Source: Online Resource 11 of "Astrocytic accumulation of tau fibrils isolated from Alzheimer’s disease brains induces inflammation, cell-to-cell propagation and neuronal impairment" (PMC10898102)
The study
The authors expose cultured human astrocytes, derived from induced pluripotent stem cells, to tau fibrils extracted from post-mortem human brain, and examine how the cells handle the fibrils and what follows for the cells.

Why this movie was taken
It is part of the live imaging of internalised fibrils. Astrocytes received sonicated fibrils from Alzheimer's disease brain (25 mg starting tissue/ml) for 3 days, were washed, stained for 30 min with Amytracker 680 (red; binds amyloid structures such as the core of tau fibrils), washed again and kept in tau-free medium. The grey image shows the cells; it looks like transmitted light, but the paper does not name the mode. Single panel, 40x objective, one image every 3 min in recordings lasting 3 days; this clip is an excerpt. The small clock at top right appears to run from about 15:15 to 16:12 (h:min). Scale bar 25 µm, bottom right. A white ellipse drawn on the frames marks a region of interest.

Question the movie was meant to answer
Where is the labelled tau over time, and does any of it move within or between astrocytes?

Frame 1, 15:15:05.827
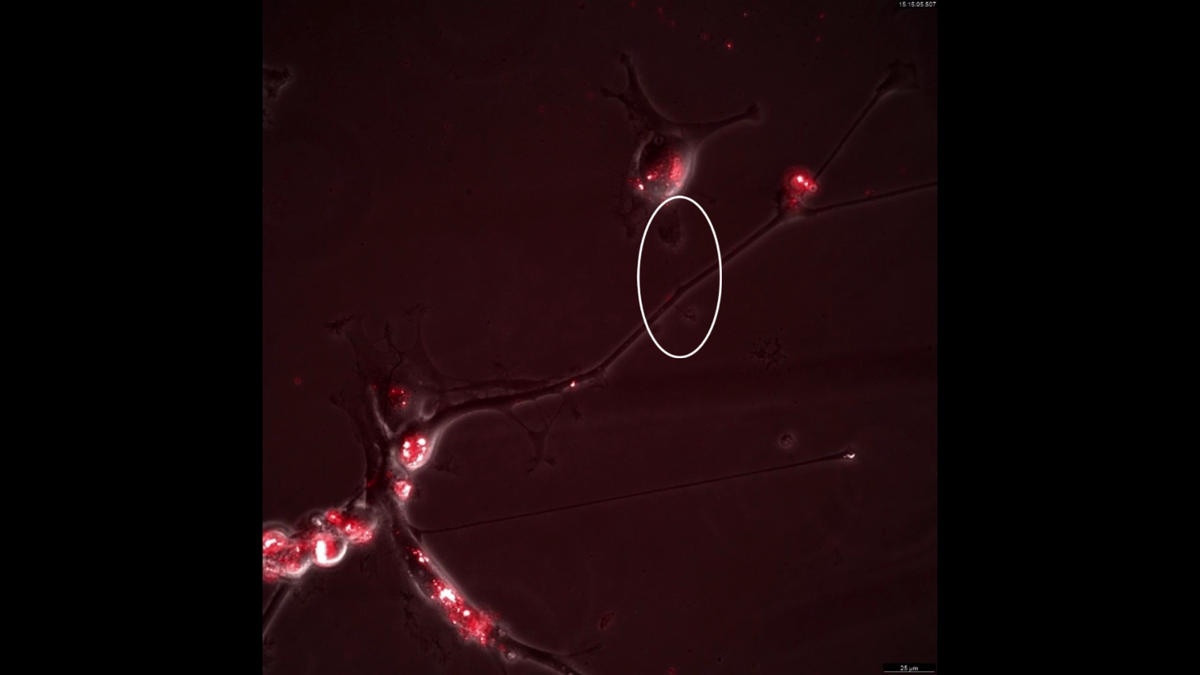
These are human iPSC-derived astrocytes, three days into handling tau fibrils from Alzheimer's brain. In other work, astrocytes take up such fibrils by endocytosis or phagocytosis and route them to endosomes and lysosomes, where the tightly packed amyloid core resists digestion. Motors on microtubules can carry these compartments along processes, and cells may also pass aggregates on by release and re-uptake or through direct contacts. Because the dye and free tau were washed away, Amytracker mainly follows material already taken up, although it reports amyloid rather than tau specifically and cannot identify the compartment.

At this point the load sits mostly in the cell bodies, as dense clumps and separate puncta, consistent with accumulation in vesicles. The clustered rounded cells are the most heavily loaded; some may be stressed or dying, though a single frame cannot show that. The spindle-shaped cell below them carries puncta along its length. The long process linking this group with the small loaded cell body beyond holds only sparse signal: one bright punctum, and a faint one inside the ellipse. The marked region also spans the gap between this process and the upper, multipolar astrocyte, whose labelled body lies just outside it. A very thin, unlabelled thread rises from a small kink in the process toward that astrocyte's sheet; it is too faint here to say that it reaches it, so any transfer remains to be shown.

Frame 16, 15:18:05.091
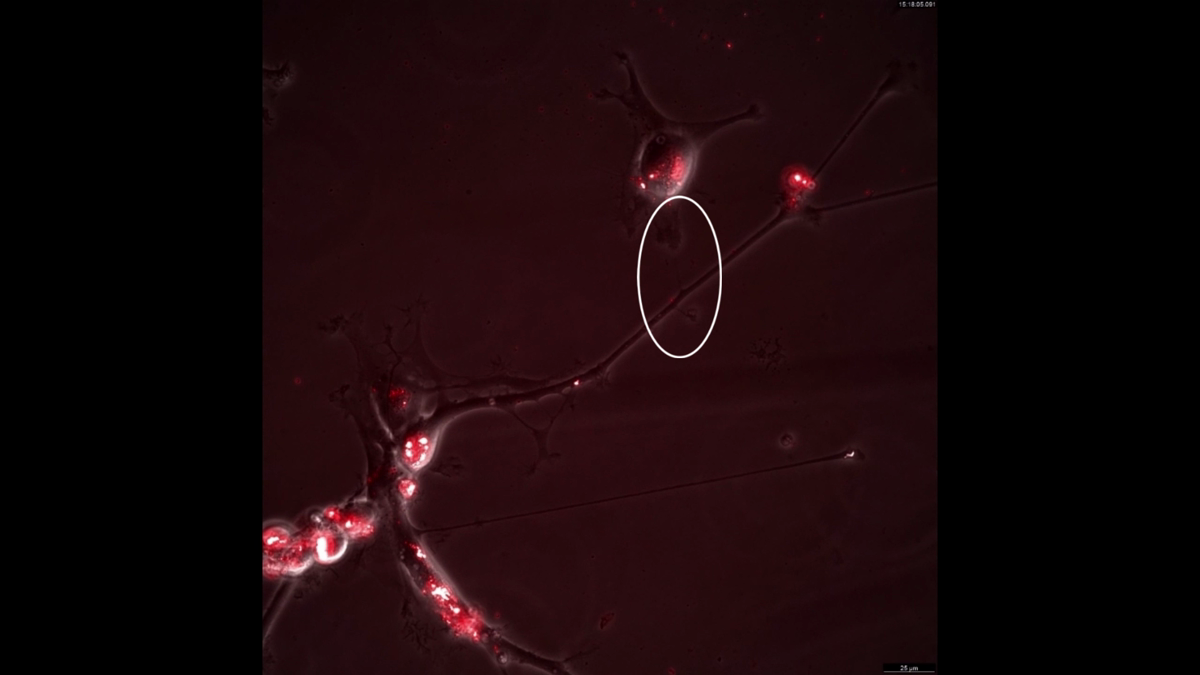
Over these three minutes, the astrocytes mostly move their stored amyloid by moving themselves. The spindle-shaped cell slides about 4 µm toward the cluster, its outline and load travelling together. The loaded rounded cell at the base of the long process also shifts slightly, with its clumps keeping nearly the same arrangement. Label outside the cells stays put, so this is not stage drift; actomyosin tension is probably pulling on these bodies.

Within the long process, the bright punctum advances about 2 µm away from the cluster and the faint one in the ellipse shifts slightly the same way. Motors could carry them, since frequent pauses or reversals between images would hide much faster runs, but sliding or stretching of the process could also explain so small a step. A refractile, mostly unlabelled granule appears on the process nearer the cluster. In the marked region, a thread well under a micrometre across can now be followed over roughly 16 µm from the kink in the process to the upper astrocyte's sheet. The two cells are therefore probably in contact before any label moves between them, though the image cannot show who made the thread or whether it is open-ended. No label crosses it.

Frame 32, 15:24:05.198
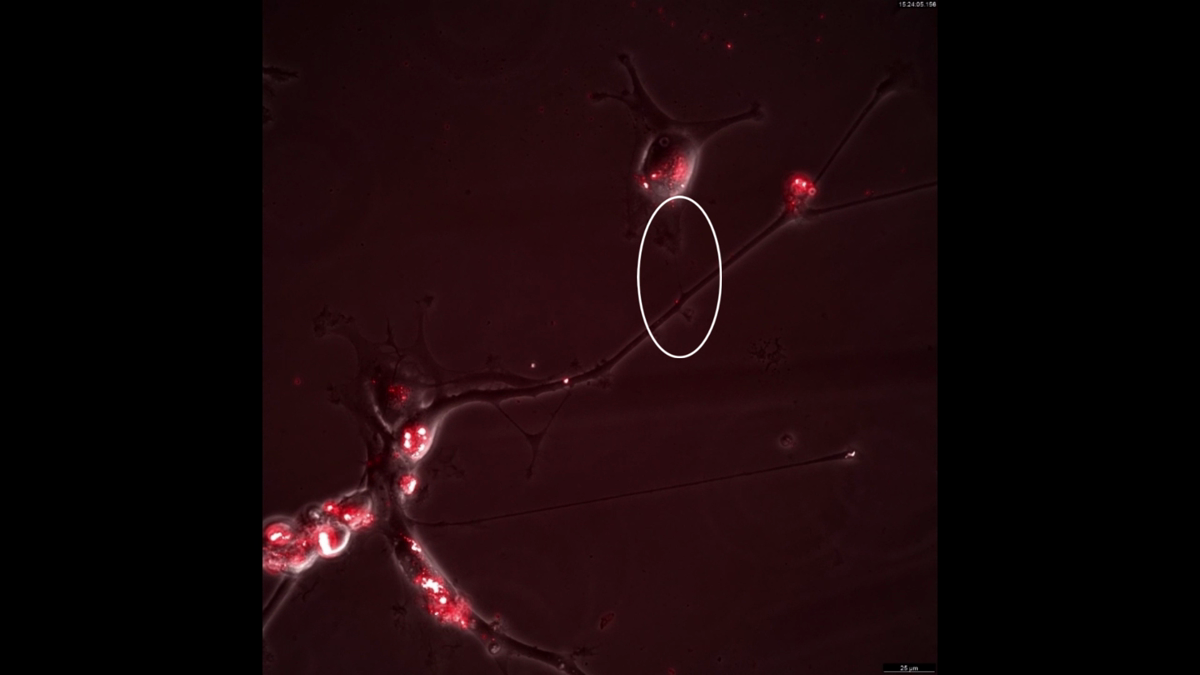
The long process now shows amyloid moving against its surroundings. Its bright punctum reverses and travels about 7 µm back toward the cluster, most of it in the first three minutes, while the faint one in the ellipse edges 2–3 µm the other way. The bright punctum also passes from the lower to the upper edge of the process. Sliding of the whole process would carry both puncta in one direction, so independent movement becomes more likely, either by motors on microtubules or as particles carried on the surface; local stretching could still contribute. The thin thread from the kink to the upper astrocyte's sheet persists, with the faint punctum a few micrometres from its base.

The refractile granule seen earlier is next beside the process and by the end lies several micrometres off it. Its brightness is mostly refraction rather than Amytracker, so it says little about amyloid release; it may be debris drifting past, and three-minute sampling cannot confirm identity.

The spindle-shaped cell and the rounded cell keep advancing about 5 µm with their loads. The thin fibre's base shifts with them while its refractile, unlabelled tip stays fixed, consistent with continued pulling against anchored ends. No label reaches the upper astrocyte.

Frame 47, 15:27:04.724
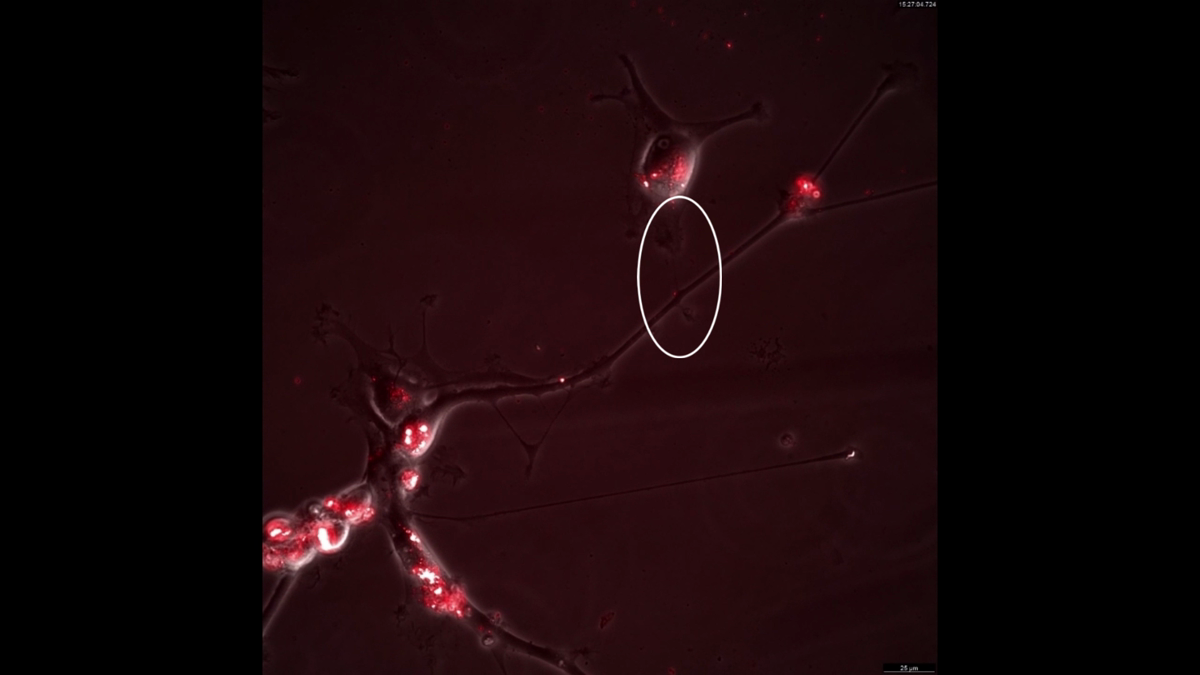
The faint amyloid punctum in the marked region has left the axis of the long process and now sits on its upper edge, about 4 µm from its last position and on the side facing the multipolar astrocyte. There it meets the base of the very thin thread that was already running from the process to that astrocyte's sheet, so the label is joining an existing contact rather than triggering a new one. This could be a filopodium or a tunnelling-nanotube-like bridge; human iPSC-derived astrocytes have been filmed passing tau aggregates through such threads (PMC10276914). The image does not show whether this one is open-ended or which cell made it. The label has reached the thread's base and has not crossed.

The bright punctum creeps about 2 µm further toward the cluster, extending its earlier reversal. The refractile particle beyond the process moves roughly 9 µm farther away with no visible protrusion around it, which favours a free or loosely attached particle. The spindle-shaped and rounded cells keep advancing with their loads, probably still pulled by actomyosin.

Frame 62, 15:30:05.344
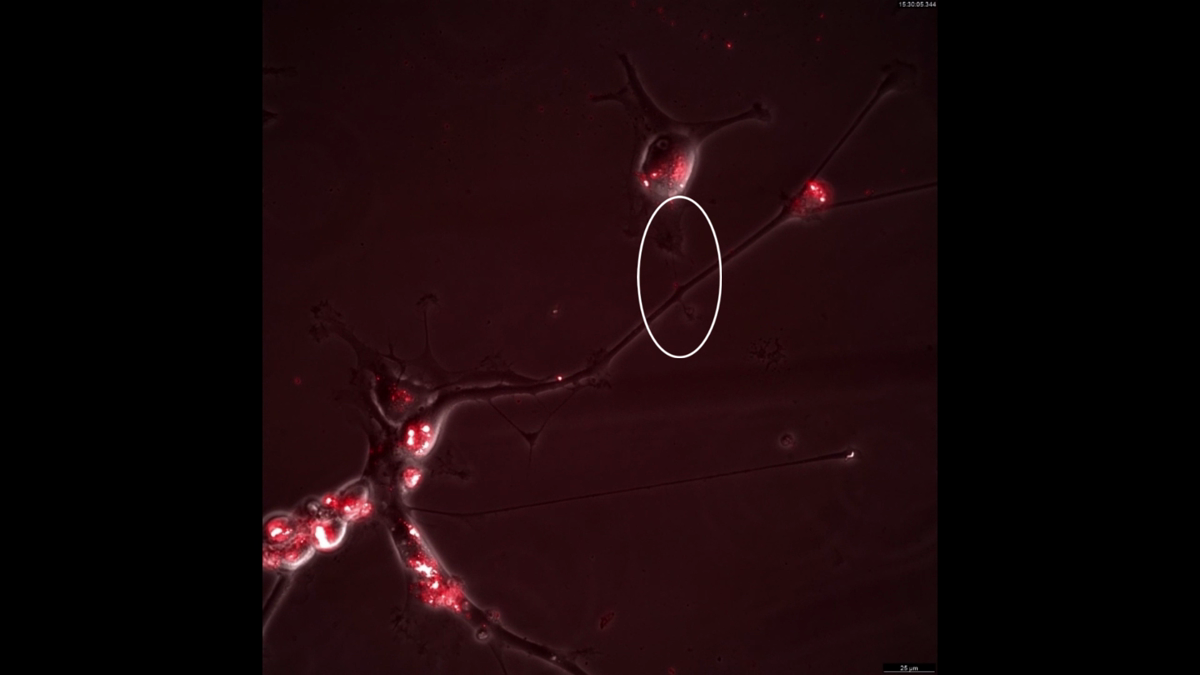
The faint amyloid punctum in the marked region has now left the long process and sits 3–4 µm out along the thin thread, toward the sheet below the multipolar astrocyte. An unlabelled thickening on the thread ahead of it shifts about 2 µm the same way, so more than the label may be moving. The punctum has not reached that cell's body, and transfer is still unproven. Myosin motors on actin, or microtubule motors if the thread contains microtubules, could carry a vesicle this way. Rearward flow along a protrusion of the upper astrocyte could also pull a surface-bound particle.

By contrast, the refractile particle beyond the process jumps about 20 µm with no visible support, strengthening the case that it is free or loosely attached. The bright punctum in the long process creeps only 1–2 µm toward the cluster.

The small loaded cell body at the far end shifts about 5 µm away from the cluster, its clumps rearranging as it changes shape. The spindle-shaped cell advances about 3 µm toward the cluster, while the V-shaped protrusion beneath the long process shortens by several micrometres, probably through actomyosin tension or loss of adhesion.

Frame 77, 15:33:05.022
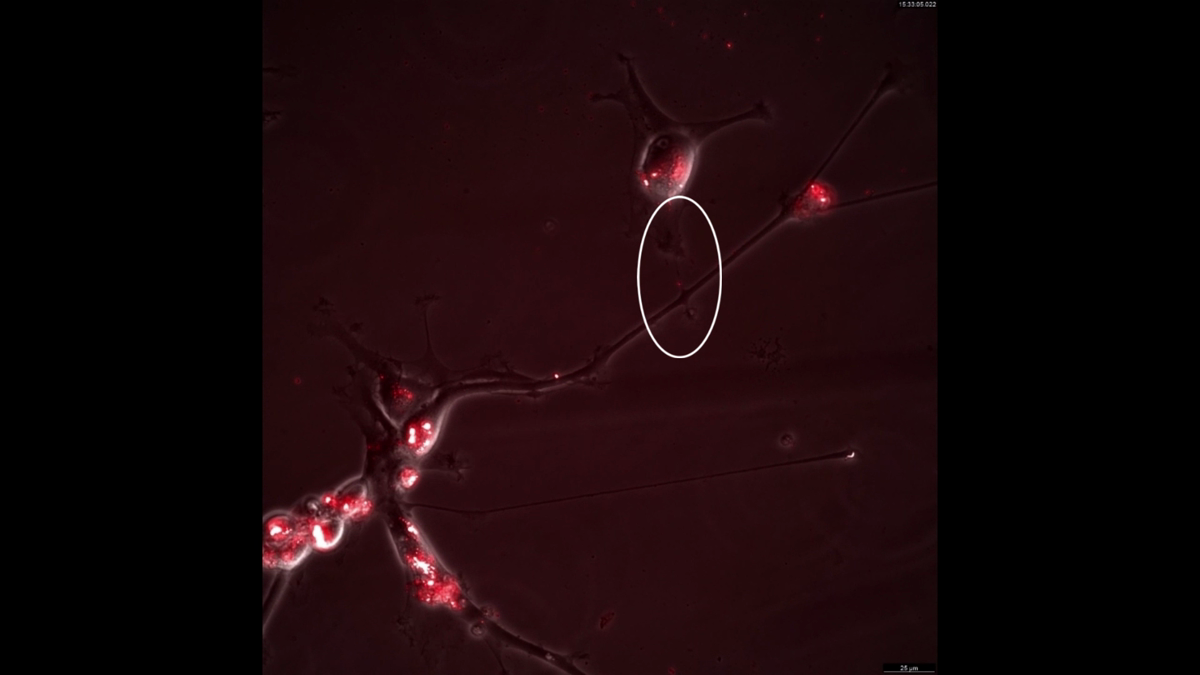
The astrocytes are reshaping the contact in the marked region as the faint amyloid punctum gets farther from the long process, now about 5 µm along the thread. The process itself has shifted about 4 µm away from the upper astrocyte and the punctum only about 2 µm sideways, so this separation need not be motor transport. A punctum held on or in an anchored thread while the process slides would look the same. The process stays drawn into a kink where the thread joins it, suggesting that the thread is under tension. The label remains short of the upper cell's body.

The V-shaped protrusion beneath the process has vanished, leaving a small nub. Losing over 20 µm within three minutes fits detachment of its tip followed by elastic and actomyosin recoil; its release could also have let the process shift.

The bright punctum creeps another 2 µm or so toward the cluster, and the spindle-shaped cell still advances about 3 µm. A defocused ring lies roughly 40 µm from where the loose particle was; if it is the same particle, it is drifting freely in the medium.

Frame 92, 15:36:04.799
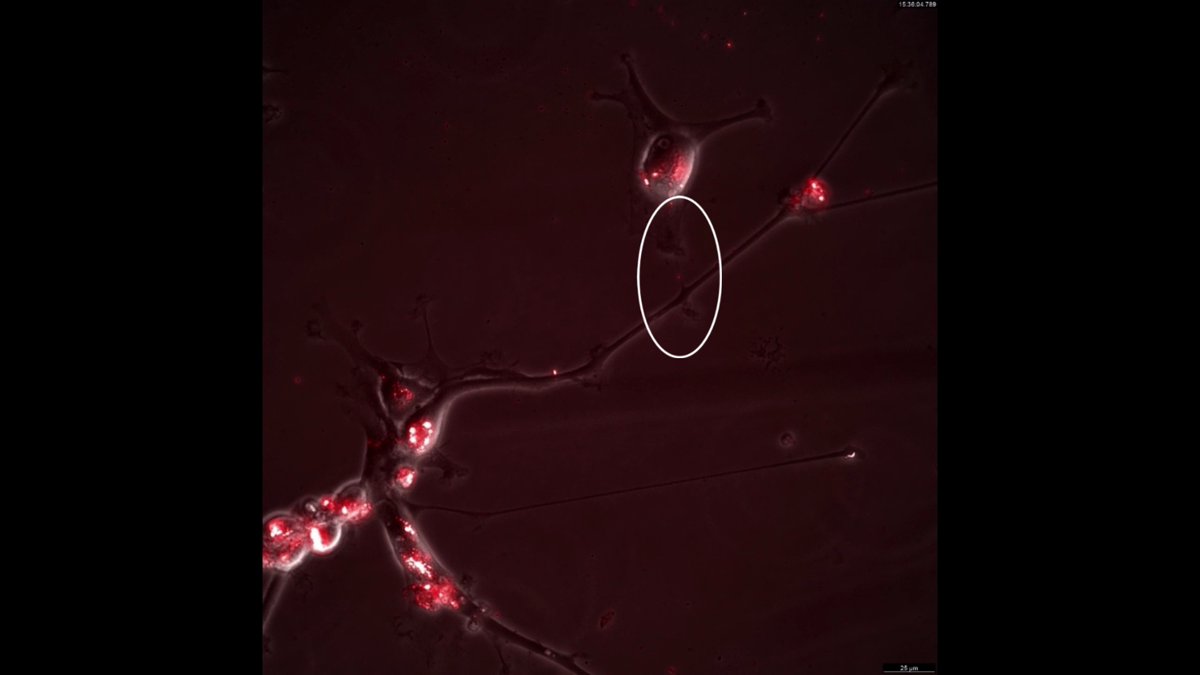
The faint amyloid punctum now moves 3–4 µm closer to the multipolar astrocyte, whose body stays put, so it is no longer just being left behind on an anchored thread. The long process swings back less than 1 µm in that direction, so shared motion explains only a small part of the step and most of it is movement along the thread. Motors could drive that advance, as could rearward flow of actin and membrane along a protrusion of the upper cell. The punctum is still some 12 µm short of the sheet beneath the upper astrocyte, so no transfer is shown.

The bright punctum in the long process shifts 1–2 µm toward the cluster, which gives no sign of a fast run.

The spindle-shaped cell's load nearly stops advancing toward the cluster, suggesting that pulling has eased or is balanced by adhesion. Nearby, the unlabelled protrusion beside the small loaded rounded body spreads into a fan, probably by actin assembly. In the far loaded cell, clumps shift about 2 µm without entering the long process.

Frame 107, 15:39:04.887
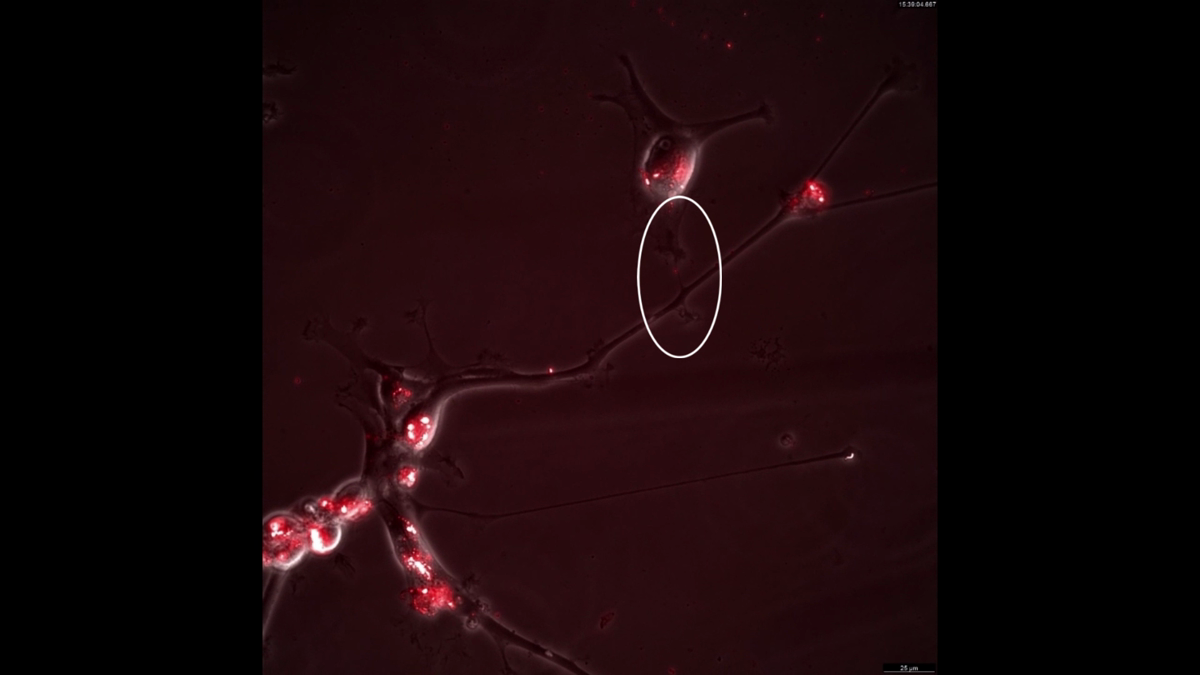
The faint amyloid punctum in the marked region moves another 3–4 µm along the thin thread toward the multipolar astrocyte. The long process hardly shifts this time, so shared motion explains little of the step. This strengthens the case for movement along the thread, by motors carrying a vesicle or by retrograde actin flow pulling the particle. The thread behind it still runs down to the kink in the process, so the particle is advancing along an attached thread. The upper astrocyte's sheet also reaches somewhat closer, with a ruffled lower edge, leaving about 6–7 µm between it and the punctum. No transfer is shown.

The bright punctum in the long process creeps about 2 µm toward the cluster, still without a fast run. Around the cluster, the fan beside the small rounded body thins to a dark ridge, while new unlabelled folds appear at the group's outer edge, probably actin-driven ruffling. The spindle-shaped cell's load stays in place, consistent with its pull being balanced.

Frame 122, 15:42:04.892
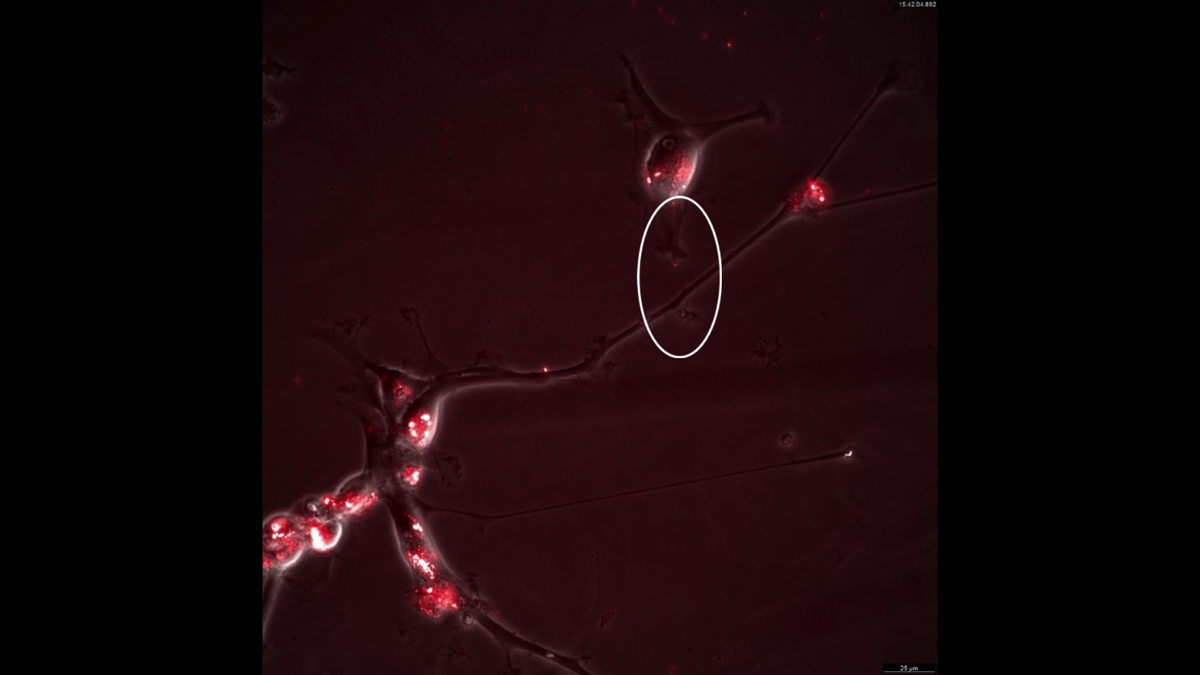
The faint amyloid punctum keeps moving along the thread toward the multipolar astrocyte. The label advances another 3 µm and lies about 4 µm from the lower edge of that cell's sheet. Behind it the thread is fainter but still runs down to the long process, whose kink flattens while the process itself shifts by no more than a micrometre or two. Tension at the attachment has probably eased without the thread letting go. Because the process end stays attached as the label moves off, the particle is travelling along a standing thread rather than being pulled in on a retracting free end. Retrograde flow along a protrusion of the upper cell would do this to a surface particle; motor transport within a bridge would look similar. Uptake is not shown.

The same astrocyte withdraws about 10 µm of a side branch at its opposite end, so it is remodelling more widely. In the long process, the bright punctum creeps about 3 µm toward the cluster. The ridge beside the small rounded body opens into a fan again, consistent with cyclic actin ruffling.

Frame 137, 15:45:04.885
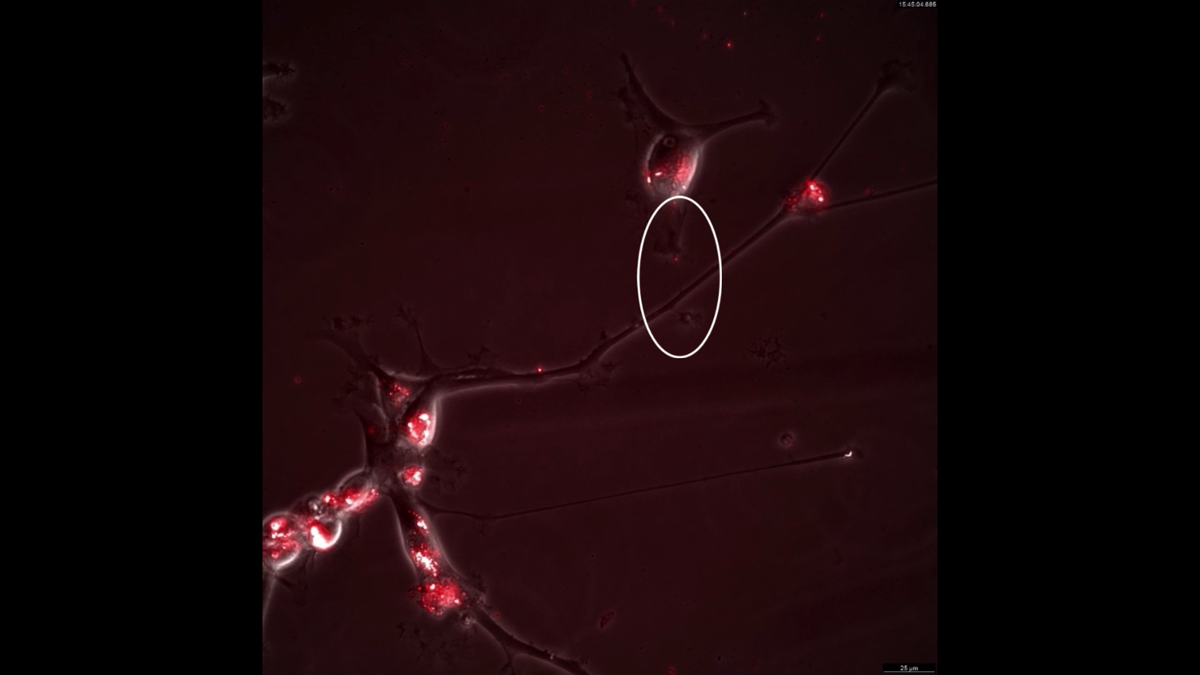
The multipolar astrocyte's edge and the faint amyloid punctum now move the same way. The right-hand lobe of the sheet beneath its body pulls back, while the punctum advances 2–3 µm in the same direction and stays about 3 µm beyond the edge. Because the cell body stays put, this is local retraction rather than migration, probably by actomyosin contraction or retrograde actin flow, which could also draw the particle along the thread. The thread remains visible between the punctum and the long process, so its far end is still attached. The particle remains outside the visible sheet, so uptake is still unproven.

In the long process, the bright punctum moves about 3 µm toward the cluster; the nearby bend shifts the same way, so some of this step could be shared motion. The spindle-shaped cell's load moves about 2 µm sideways without a clear advance or retreat, while the fan beside the small rounded body thins once more, as expected of repeated ruffling.

